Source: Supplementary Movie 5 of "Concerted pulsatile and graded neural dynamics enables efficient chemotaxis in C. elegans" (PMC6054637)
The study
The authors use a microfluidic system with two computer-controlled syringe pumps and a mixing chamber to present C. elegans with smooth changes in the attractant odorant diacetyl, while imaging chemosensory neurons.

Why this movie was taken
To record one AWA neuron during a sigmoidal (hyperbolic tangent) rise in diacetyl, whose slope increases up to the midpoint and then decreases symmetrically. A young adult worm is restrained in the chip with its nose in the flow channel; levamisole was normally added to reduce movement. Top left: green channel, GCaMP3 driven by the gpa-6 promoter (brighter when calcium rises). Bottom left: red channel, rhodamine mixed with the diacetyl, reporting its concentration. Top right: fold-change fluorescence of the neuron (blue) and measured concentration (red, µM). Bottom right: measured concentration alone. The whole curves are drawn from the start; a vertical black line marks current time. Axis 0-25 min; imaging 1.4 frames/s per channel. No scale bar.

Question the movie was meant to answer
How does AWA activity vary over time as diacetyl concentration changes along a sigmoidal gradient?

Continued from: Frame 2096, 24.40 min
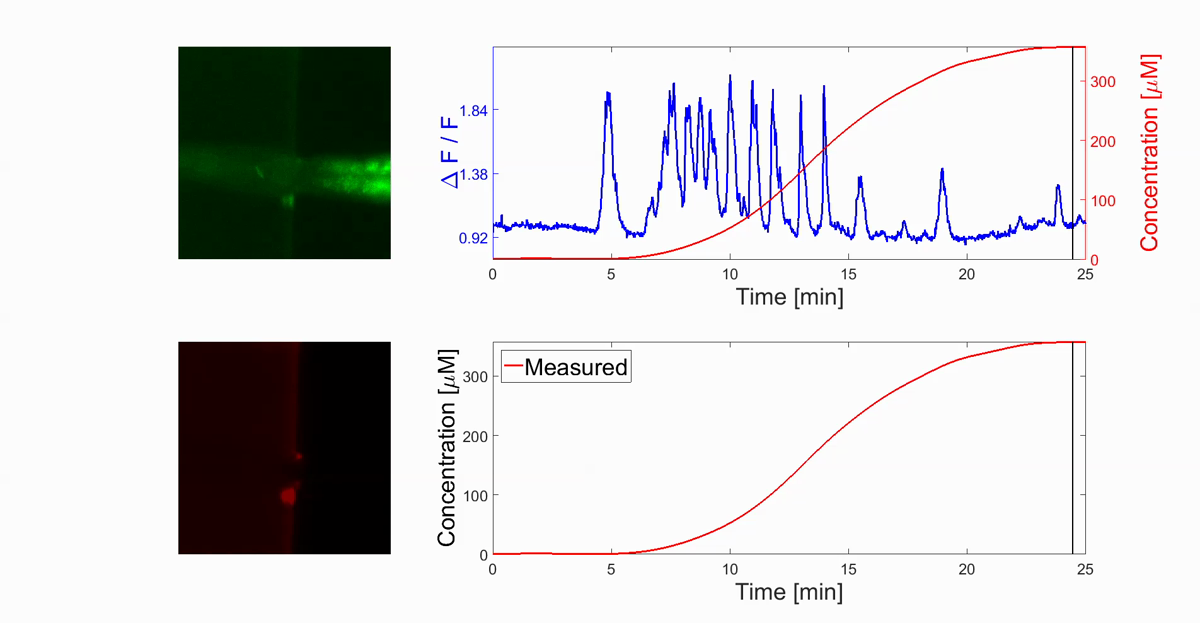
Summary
AWA senses diacetyl at its nose cilia. From other work, ODR-10 receptors open OSM-9/OCR-2 channels there, and the depolarization recruits voltage-gated calcium channels. Here AWA turned a smooth odour rise into calcium pulses. It was silent until about 4.4 min, then fired one near-doubling of GCaMP3 at about 4.9 min with diacetyl barely measurable. From about 7.5 to 9.3 min it fired every half minute as diacetyl reached about 40 µM, then roughly once a minute until 14 min, still at full height. After the steepest point (about 13 min) firing faded: reduced pulses came near 15.5, 19.0 and 23.85 min, and AWA was quiet at 24.4 min in about 356 µM.

The AWA cell body is the small spot that moves forward with the head and crosses the channel edge near 21 min; its brightness follows every pulse on the trace. While the nose was in view, a thin process running to it, most likely the dendrite, brightened in step. The bright tissue behind is probably autofluorescent gut.

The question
AWA fires repeated calcium pulses that are most frequent on the early, accelerating rise, slow before the steepest point, and become small and rare as the rise flattens. Eight large pulses came from 7.6 to 13.0 min, but only four, three of them reduced, came afterwards. The movie answers the question clearly for this one neuron; the full trace, especially at 6.17, 14.97, 21.14 and 24.40 min, shows it. Activity follows neither concentration nor instantaneous slope, because similar slopes gave more firing before the midpoint than after. It only partly answers why. In another worm of this study, on a steady ramp of about 25 µM per minute, AWA still fired full-sized pulses after 25 min, near 470 µM and at a fractional rise of only about 5% per minute. ODR-10 saturation, fatigue with time and low fractional rise are therefore weak explanations on their own. Adaptation to the recent slope fits both worms best, but worm-to-worm differences could also contribute.

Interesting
1. Pulse rate falls before pulse height. Spacing doubled by 10 min, yet height held until 14 min. Odour drive may set timing while calcium-channel availability sets height. Moderately sure; GCaMP3 saturation could hide earlier height changes. Voltage recording with a faster calcium sensor, and egl-19 mutants, would test this.

2. AWA pulsed at about 4.9 min, before measured diacetyl rose. It may detect traces that rhodamine misses, since in other work it responds to 11.5 nM (PMC6894930), or this may be spontaneous. Uncertain. Repeats with dye-only flow, odr-10 mutants and known nanomolar steps would tell.

3. A pulse came at 23.85 min on a nearly flat plateau. The cell body itself brightened, so moving tissue is an unlikely source; steady receptor current may occasionally reach threshold after a long rest. Fairly sure of the pulse, unsure of the cause. Long plateaus at several concentrations would test the cause, and a calcium-insensitive marker in AWA would show how much of the slow baseline drift is optical.

